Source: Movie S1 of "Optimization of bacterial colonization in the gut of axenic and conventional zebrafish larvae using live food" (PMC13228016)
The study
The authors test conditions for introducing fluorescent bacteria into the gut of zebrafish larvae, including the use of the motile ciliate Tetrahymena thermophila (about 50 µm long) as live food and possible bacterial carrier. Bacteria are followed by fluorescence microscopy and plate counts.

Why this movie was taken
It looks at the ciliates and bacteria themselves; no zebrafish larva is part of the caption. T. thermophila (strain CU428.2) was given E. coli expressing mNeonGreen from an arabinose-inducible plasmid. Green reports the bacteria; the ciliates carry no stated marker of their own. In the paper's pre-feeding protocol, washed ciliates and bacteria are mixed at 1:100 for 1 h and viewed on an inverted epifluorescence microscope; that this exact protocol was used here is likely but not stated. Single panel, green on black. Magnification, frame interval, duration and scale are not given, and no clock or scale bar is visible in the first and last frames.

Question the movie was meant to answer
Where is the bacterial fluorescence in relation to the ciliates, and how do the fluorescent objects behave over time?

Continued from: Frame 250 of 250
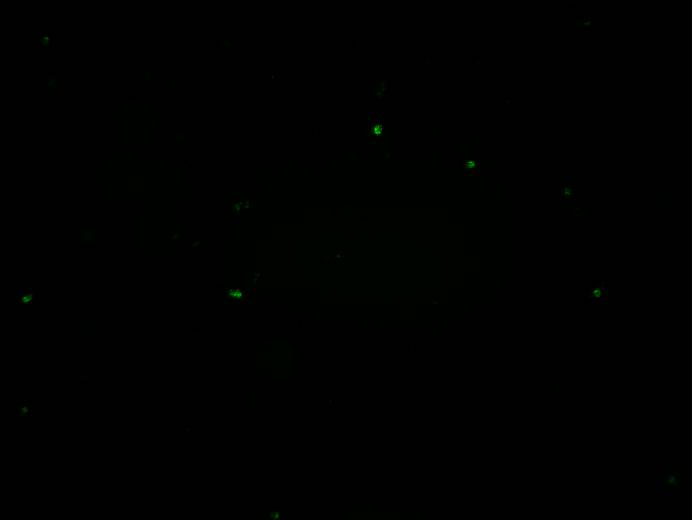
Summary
Tetrahymena gathers bacteria with its oral cilia and packs them into food vacuoles, while its body cilia propel the cell. Feeding had probably occurred before frame 1, when E. coli mNeonGreen was already in compact, patchy packets. Through frame 57, loaded ciliates swam on independent courses, and one out-of-focus cell wobbled every ten or eleven frames, as expected of helical swimming. The brightest swimmer reached a faint, fixed clump at about frame 54, pushed it into a new arrangement, rounded it once completely by about frame 107, and left by frame 125, regaining its cruising speed only after about frame 160. The blurred cell came into focus at frames 84–93, showing several bacterial patches, turned, and stopped abruptly at about frame 110; it is the elongated cell that later pivoted. Two right-hand cells passed closely twice, near frames 21 and 173, without visible transfer. A second fast cell crossed as a blur from about frame 150, came into focus near frame 196 and left by frame 224. Packets stayed together to frame 250, with no visible shedding. Real speeds are unknown because the movie lacks time and distance scales.

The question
Partly answered. Most of the brighter bacterial signal moves in compact packets on independent, self-propelled courses, so the E. coli are almost certainly carried by ciliates (frames 1–57, 125–195). Patches stay together through turns and resolve separately at frames 93 and 250, making food vacuoles the best explanation. However, cell outlines are not visible, so bacteria attached to the surface are not excluded. Uptake itself is not seen. Packets that stay fixed, including one fairly bright ring, remain ambiguous: clumps, egested material or inactive ciliates. The movie supports Tetrahymena as a mobile carrier, but does not show bacterial survival or delivery to larvae.

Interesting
1. The brightest ciliate shifts the clump on arrival (frames 53–58), then circles it at half speed or less while the clump stays still and keeps its signal to within about a tenth. Mechanical interaction is therefore nearly certain, and large-scale grazing is unlikely; whether it was edge-following or browsing is open. Test with bacterial clumps versus inert beads, adding brightfield.

2. Swimming state, more than focal depth, seems to set speed. One loaded cell stops within about five frames (107–110) without leaving focus, while another holds about 10 units per frame in and out of focus (frames 182–224). The brightest swimmer keeps one flank toward the same side throughout (frames 1–195), whereas the blurred cell wobbles regularly, so gliding along a surface versus helical swimming is a fair but unproven reading. Test with a membrane or ciliary marker and timed, high-speed imaging in depth.

3. The brightest swimmer's signal is often strongest at its trailing end (frames 40, 47, 154). Loaded vacuoles may gather toward the posterior, or newer, less digested bacteria may be brighter. Low confidence. Test with a pulse of labelled bacteria, an acid-sensitive vacuole dye and an anterior marker; plating washed, lysed ciliates would test survival.

